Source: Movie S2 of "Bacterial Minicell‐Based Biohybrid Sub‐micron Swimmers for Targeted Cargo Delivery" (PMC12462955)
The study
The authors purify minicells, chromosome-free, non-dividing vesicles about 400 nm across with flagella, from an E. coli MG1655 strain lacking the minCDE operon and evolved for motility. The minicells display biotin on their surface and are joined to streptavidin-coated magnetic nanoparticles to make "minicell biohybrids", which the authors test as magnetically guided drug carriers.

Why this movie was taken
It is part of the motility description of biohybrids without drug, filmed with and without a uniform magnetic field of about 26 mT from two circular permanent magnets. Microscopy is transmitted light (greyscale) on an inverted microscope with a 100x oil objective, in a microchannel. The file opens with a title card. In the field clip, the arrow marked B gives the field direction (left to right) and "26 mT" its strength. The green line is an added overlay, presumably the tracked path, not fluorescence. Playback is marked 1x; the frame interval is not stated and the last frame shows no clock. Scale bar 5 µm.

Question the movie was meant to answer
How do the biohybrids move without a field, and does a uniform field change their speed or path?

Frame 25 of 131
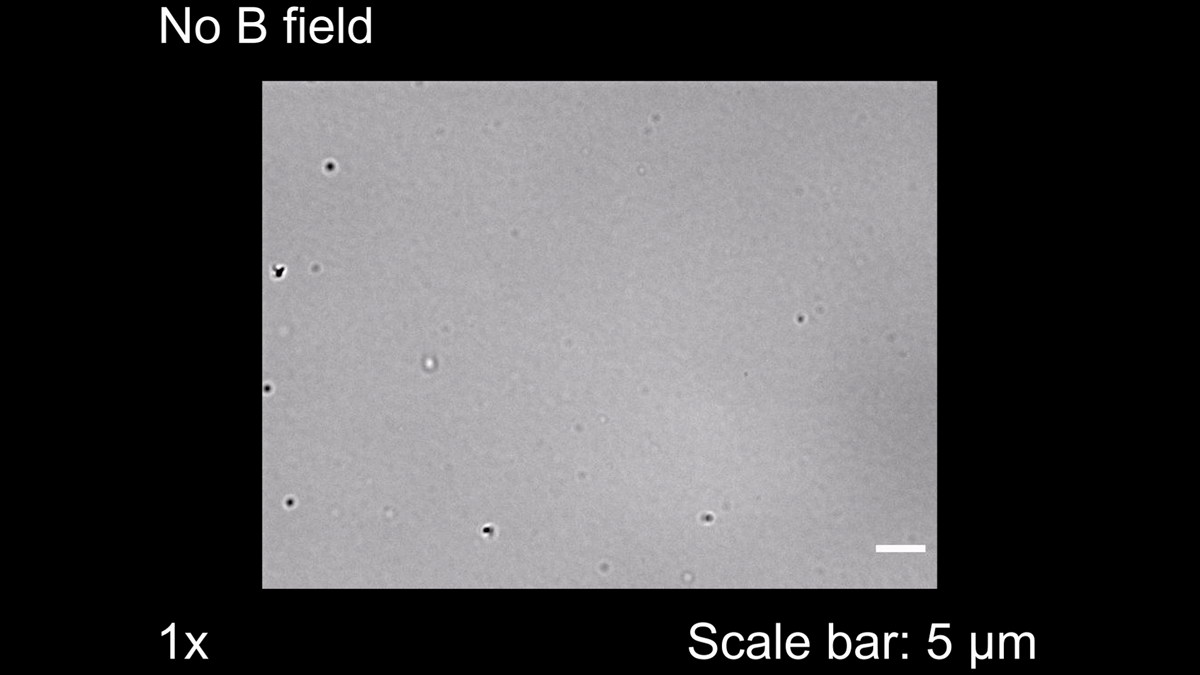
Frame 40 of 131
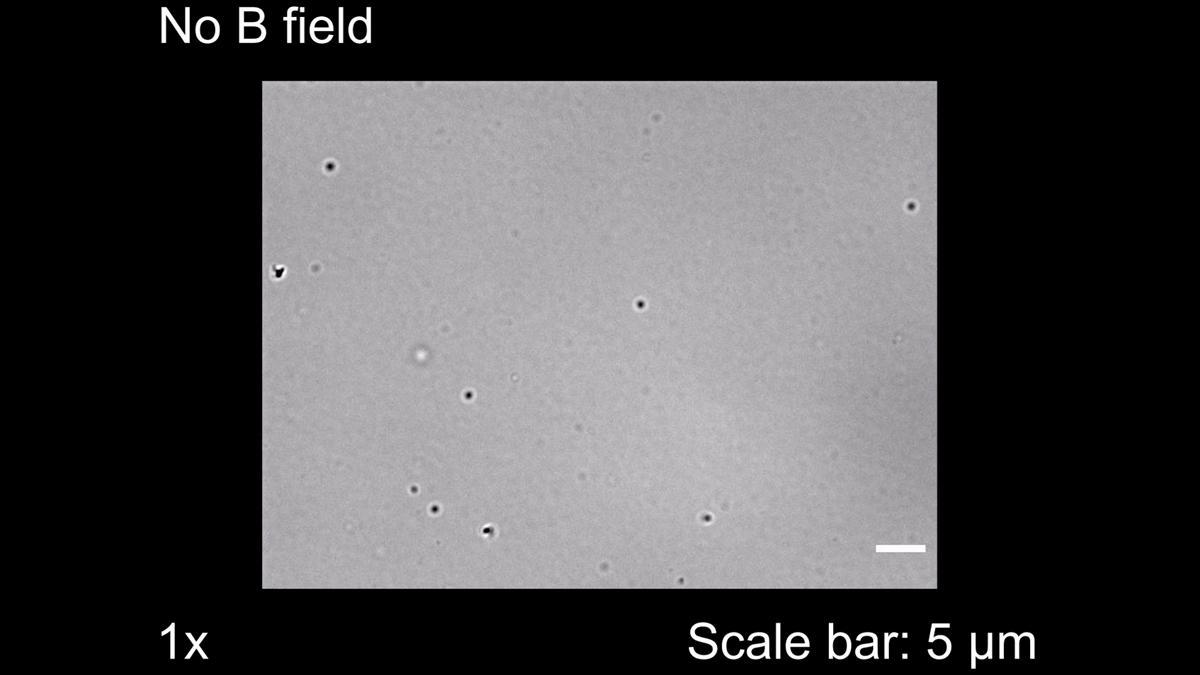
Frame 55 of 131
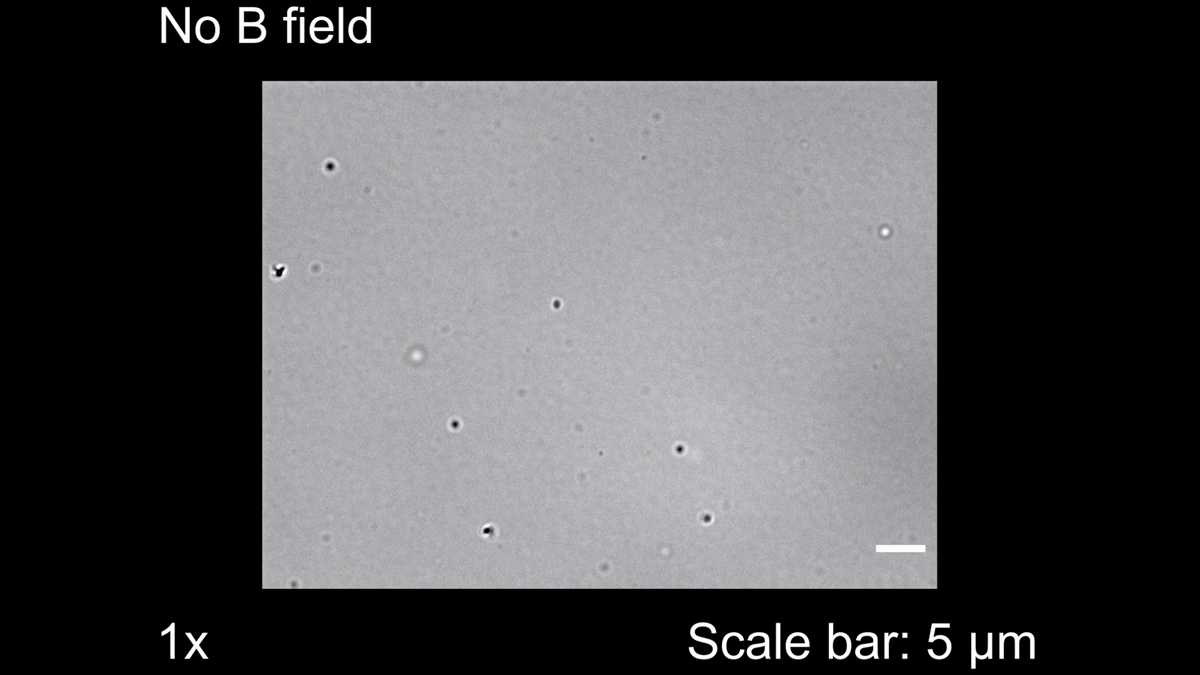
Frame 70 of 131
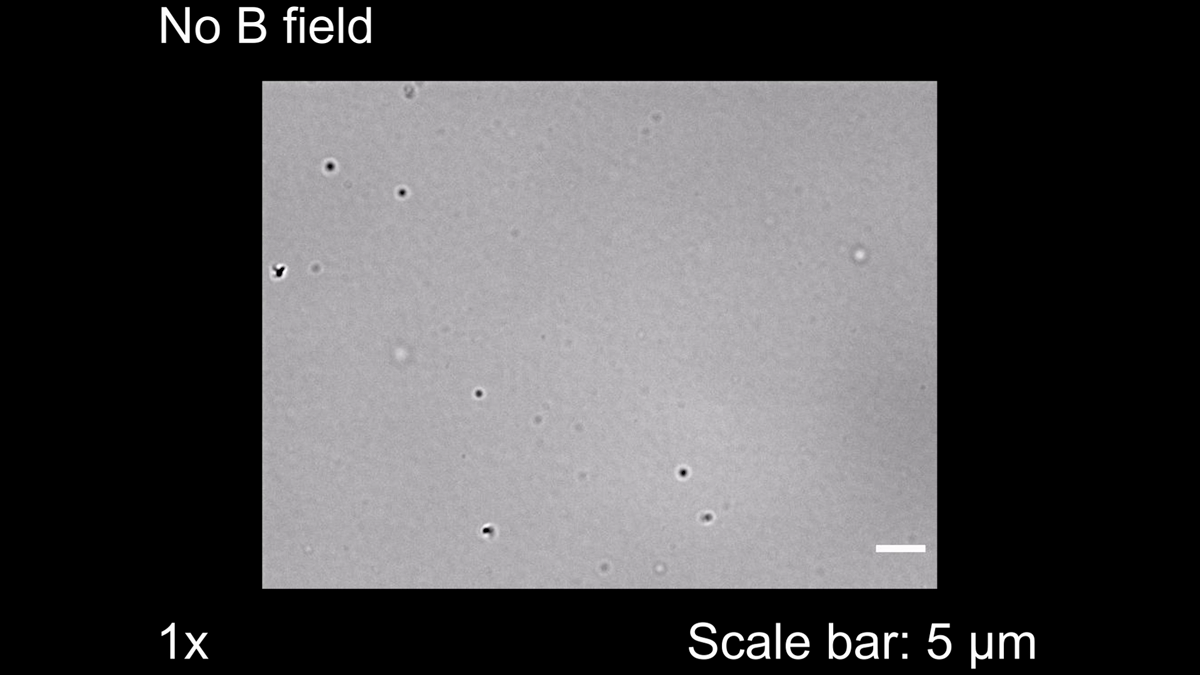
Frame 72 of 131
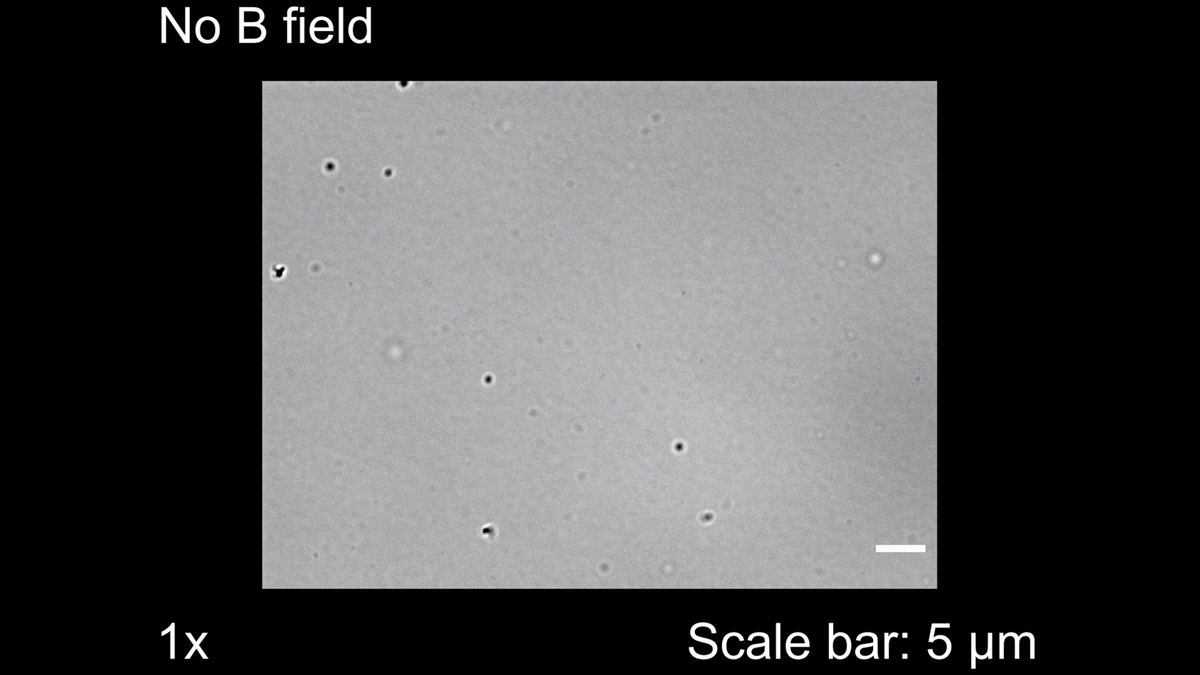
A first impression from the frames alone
One biohybrid backs up twice along its own line: the first back-up is followed by the same course, the second by a large turn. Seen: this individual runs leftward for about 28 µm along a nearly constant line. It stalls or backs up slightly around frames 31-35 and then resumes on the same line. It backs up again by about 3 µm after frame 48, with little sideways shift and at roughly half its forward pace, pauses around frames 52-55, and leaves on a course about 30-45 degrees off the old one. Established: wild-type E. coli with many flagella usually reorients when the bundle comes apart, whereas cells driven by one or a polar tuft of filaments can reverse along their own axis. Inference: a polar-derived minicell may carry so few flagella, placed so asymmetrically, that motor switching gives run-reverse motion, perhaps with a turn on restart, instead of classic run-tumble. A snag on the glass that recoils the body is the main alternative.

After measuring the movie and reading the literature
A magnetised bacterial minicell briefly backs up while swimming
One of seven tracked swimmers, a tiny magnetised vesicle made from E. coli, stopped and moved back along its own path twice (about 1.3 and 3 µm); a flagellum running in reverse is the likeliest reason, but this was not tested and a pause with random jostling is not ruled out.

The cause of these back-ups cannot be tested here: flagella are not visible, there is no non-switching strain, and depth is not measured. What is seen is the motion of one swimmer.

Most E. coli change direction by tumbling, when the flagellar bundle opens and the cell jitters in place. A swimmer with one flagellum has no bundle to open; if its motor switches, it should back up. In the no-field clip, 1 of 7 run-scoring tracks backs up, twice. Between frames 31 and 33 it retreats 1.35 µm and then resumes within about 5-12° of its course. Between frames 48 and 53 it takes five backward steps, 2.95 µm in total at 43% of forward pace, is nearly still until frame 55 and leaves about 20-27° off course. The deviation reaches about 45° only through later curving, so 'large turn' is partly wrong. Drift, splices and identity errors are excluded for this track. Its contrast changes in both events, so collinearity holds only in projection.

The main rival is a pause with Brownian motion. By chance, one stop gives event 1 in 0.3-7% of cases and event 2 in 0.003-1.6%; the most similar non-running object supports the upper ends, and neither figure is corrected for picking this swimmer out of seven. Event 1 alone proves little, and event 2 is suggestive. A snag is less likely: no object stands out at either site and the retreat does not decay like recoil, but a transparent defect is untested.

Three measurements speak against a general run-reverse habit. Six of seven tracks here show nothing. In bare minicells (S1), 114 tracks give at most one weak back-up and one sharp turn that never resumes. S5 gave none in 4 tracks, and two S4 flags remain unchecked. The backward pace is also well below forward, unlike the near-equal speeds reported for P. aeruginosa and E. coli ATCC10798.

The source paper reports run-and-tumble motion, and neither Figure 3 nor S8 identifies reversals. The nearest paper found about 89% single-flagellum minicells in a Δmin strain but scored runs and tumbles. Reversal itself is known in E. coli with few curly filaments or when jammed.

I commit to motor reversal at about 0.5 for event 2 and 0.35 for event 1: a possible new case of a known behaviour in one biohybrid. Labelled flagella, faster 3D tracking and cheY-deleted minicells would decide it.

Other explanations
1. Pause or tumble plus Brownian motion: about 0.3 for event 2, about 0.5 for event 1. FOR: simulated chance per stop, with step SD 0.28-0.5 µm, is 0.3-7% for event 1 and 0.003-1.6% for event 2. The most similar non-running object (track 12, SD 0.44-0.48) supports the high end, about 4-7% and 0.6-1.6%. These values are not corrected for choosing this swimmer among seven, which would raise them several-fold. AGAINST: two retreats in one 4 s track. Slow background drift (the white blob, -0.07 µm/frame in x) runs against the retreat.

2. Snag on glass with recoil: about 0.1 (event 1: 0.07). FOR: stuck particles are present. AGAINST: no decaying recoil; median-image contrast at the sites is at most 6.0, against 145 at a stuck particle and 18 at a faint one (noise 2.1); sites are about 18 µm apart. A transparent defect or trailing tether is untested.

3. Multi-flagellar tumble in which a transformed filament pulls the body back: about 0.1 (event 1: 0.08). Not separable without labelled flagella.

4. Drift, splice or identity swap: excluded.

The later course change (154° to 133°) fits gradual curving better than a restart kick.

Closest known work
Nearest: PMC12203475 (opened), motile E. coli Δmin minicells tracked at 50 fps and scored as runs and tumbles; about 89% of flagellated Δmin minicells carry one flagellum. Same: kind of swimmer. Differs: different strains; my word search found no report of back-ups. Left as new: two back-ups by one minicell biohybrid, cause unknown.

PMC7522084 (opened): E. coli ATCC10798 swims forward and backward, frequently in cells with few filaments; W3110 reverses when stuck in soft agarose. Differs: whole cells, filament mutation or confinement; similar speeds both ways.

PMC7326100 (opened): reversals of jammed E. coli, also without motor switching. Differs: crowded cells.

PMC4817248 (opened): singly flagellated P. aeruginosa reverses (166 ± 15°) and pauses with course kept. Differs: species, equal run and reverse speeds.

PMC3917375 (opened): flagellar number and tumbling in trapped E. coli; no free minicells.

PMC8291660 (opened): tumbles as erratic motion in place, mean turn 62-68°.

PMC5711944 (search result only): push-pull swimming in P. putida.

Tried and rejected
1. First linker lost the swimmer at frame 41; replaced. 2. Hook in tracks 4/7 at frame 36 read as two swimmers crossing with an identity swap; track 8's last link is false. 3. S1 flags (9): 93 is edge noise; 90 and 4 are close passes with doubtful identity; 76 is a close encounter, ambiguous; 3 and 15 are curved turns; 28 is ambiguous because it fades; 8 is a sharp turn; 16 is weak. The first strip had a wrong offset for one clip; a check fixed it. 4. Two S4 flags (tracks at frames 65 and 109) not inspected. 5. No rate is claimed: the flagging rule needs a straight run and an immediate backward step, so it would miss a reversal after a pause, and dense S1 has identity swaps. It did find both known events. 6. Field-clip tracking was mostly noise. 7. Earlier wording that the retreat was steady and event 2 hard to explain passively was withdrawn.

